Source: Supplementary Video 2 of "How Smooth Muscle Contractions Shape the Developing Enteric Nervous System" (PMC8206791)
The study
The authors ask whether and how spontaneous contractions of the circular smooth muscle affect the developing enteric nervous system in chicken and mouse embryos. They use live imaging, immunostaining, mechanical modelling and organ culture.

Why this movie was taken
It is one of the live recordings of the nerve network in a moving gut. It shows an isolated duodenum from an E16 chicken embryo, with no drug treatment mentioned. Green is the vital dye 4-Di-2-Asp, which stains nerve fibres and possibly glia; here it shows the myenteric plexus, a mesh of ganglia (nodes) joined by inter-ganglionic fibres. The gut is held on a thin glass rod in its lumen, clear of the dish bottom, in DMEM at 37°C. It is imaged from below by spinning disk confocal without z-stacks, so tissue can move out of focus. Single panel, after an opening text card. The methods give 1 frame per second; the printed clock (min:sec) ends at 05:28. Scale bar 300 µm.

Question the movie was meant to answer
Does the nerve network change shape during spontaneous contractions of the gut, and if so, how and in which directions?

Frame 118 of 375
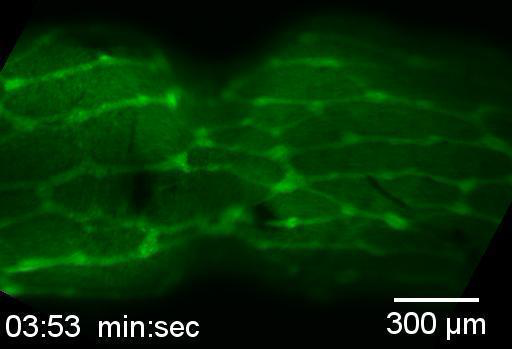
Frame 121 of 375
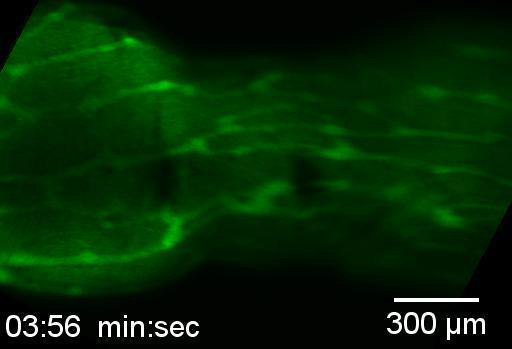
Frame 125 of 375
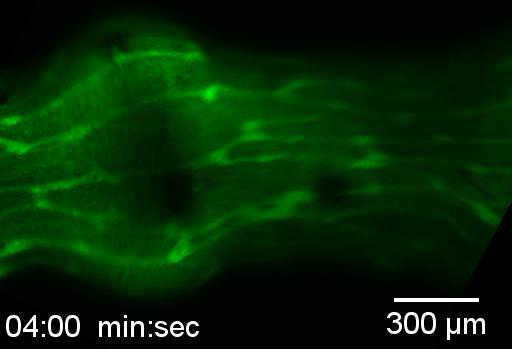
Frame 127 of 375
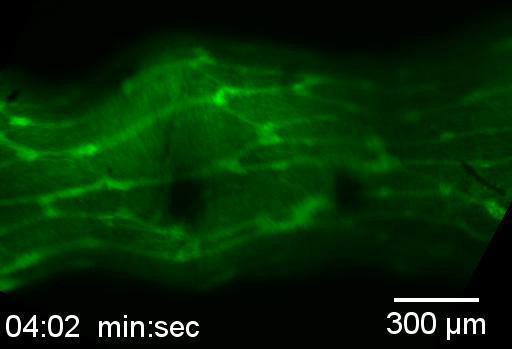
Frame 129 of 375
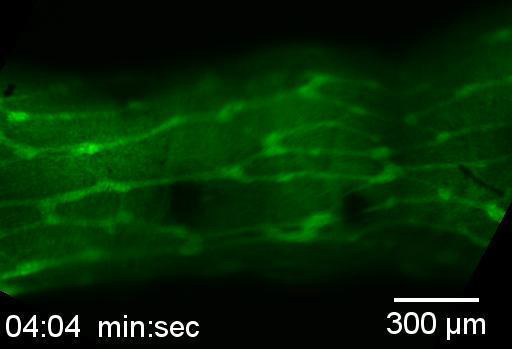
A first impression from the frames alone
The largest stretch may be on the lower strand, lengthening by about half and then returning to its starting length. By eye against the scale bar, this span is about 270-280 µm in the quiet period (frame 116). It reaches very roughly 400-440 µm at frames 125-134 and returns to about 260-280 µm by frame 178, close to its frame 51-61 value. That exceeds the gain of about one third reported for the middle neck span. The cluster also changes from a compact star to a slanted bar, so the ganglion itself seems to be drawn out. Tilt near the margin would usually shorten a projected span, so it is unlikely to create this. Strain may therefore vary strongly around the circumference within one ring.

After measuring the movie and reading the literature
Big nerve stretch is real, not strand-specific
In one embryonic chicken gut, a nerve strand and its cluster of nerve cells stretch by about half during a strong contraction and spring back, but which strand stretches most changes with the contraction and with the rest frame used for comparison.

Two tests that the strand claim needs cannot be run: there is no z-stack, and the strands cannot be compared at matched axial positions. A third, repetition in the earlier contraction, came out against it. The evidence is one gut and two contractions.

The myenteric plexus lies in the gut wall, so a ring of contracting circular muscle squeezes the network across and lengthens it along the gut. The first reader proposed that the lower strand lengthens by about half, more than its neighbours, and that strain varies around the circumference.

The lengthening is real in this event. The lower span went from 318 µm at frame 116 to 488 at frame 126 and 319 at frame 178, a gain of 53 ± 7%. Optical flow gives about 50%. The cluster's hole and paired fibres remain visible throughout, so no other structure replaced it. The ganglion cluster lengthened too, about 43% from lobe to tip, though blur adds to its outline, one frame shows little gain, and the split between cluster and fibre changes with the rest frame.

The ranking is not robust. All 4 spans lengthened in 2 of 2 contractions. In the second, the lower span leads clearly with frame 116 as rest (53 against 30-35%), nominally with frame 52 (57 against 42-54%), and not with frame 178 (53 against 53-72%). Optical flow shows the same reversal. In the first contraction the lower span has the smallest peak, 17 against 20-30%.

Frame 116 is the usual choice, being just before the contraction, and this counts for the first reader. But the middle and upper spans were then 7-16% longer than at frame 52, with the upper edge bulged. They were also 6-10% shorter at frame 178 than at frame 52, so no single rest frame is plainly neutral. Why the rest lengths differ is untested; bulge, bending, roll and slow relaxation remain open. A real difference between strands is not excluded.

Other movies do not decide it: 0 of 3 opened could be measured.

The paper already presents Video 2 as very strong longitudinal strain on inter-ganglionic fibres; single E14 contractions reach about 40%. It tracks one ganglion pair per direction and models an axisymmetric gut. What is added is a value for one E16 contraction, a rough figure for one ganglion cluster, and the caution that strand rankings depend on the rest frame.

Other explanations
(a) True circumferential variation with the lower strand strained most. For: f116 reference, 53 ± 7 against 30-35%, also by optical flow. Against: reversed with f178 (upper-middle 72 ± 10%) and in contraction 1; spans differ in axial position and length, so axial and circumferential variation are not separated. Probability 0.15.
(b) Projection or a changed tilt between rest and peak. Tilt at the peak could only hide strain, but a foreshortened rest state could inflate it; no z data, so untested. As main cause 0.1; it may contribute to any strand difference.
(c) Defocus alone elongating the cluster. Blur does enlarge the blob and f130 shows almost no gain in major axis, but lobe-to-tip distance and fibre length also grow. As sole cause 0.03.
(d) A different structure rolled into view. Against: hole, double fibre and neighbours stay visible from frame to frame. Probability 0.02.

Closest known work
Nearest opened: PMC8206791 (source). Same movie and same longitudinal stretch, called very strong. What is left as new is only a value for this one E16 gut (about 50%), a rough elongation of one ganglion cluster, and the dependence of strand ranking on the rest frame. PMC3388088 (opened at passages): mouse ganglia deformed by injection and regaining shape; imposed deformation, not contraction. PMC8222382 (opened at passages): mouse lattice formation; expects different stresses for different lattices, no strain measured in the passages read. PMC4569744, PMC7428018, PMC7582074, PMC5900429 (not opened, abstracts or openings only): mechanosensitive neurons, a stretch model and gut strain mapping; no strand comparison seen there. Gabella and Trigg 1984 (not opened, known through the source paper).

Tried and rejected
Dense optical flow as main tracker: one ganglion right of the cluster was lost, so it serves as a cross-check. Band-wise flow strain in Video 1: too noisy, and no positive control was found. Blob moments of the cluster: threshold and focus sensitive. Gut outline for bending: lower edge cut off, so bending not quantified. Hand landmarks are one observer's clicks with simulated jitter. Some points (upper-left span point at f60-116, all of f213 except the middle ones only slightly) were corrected after the a check overlay and not overlaid again; f52 was rechecked in a check.

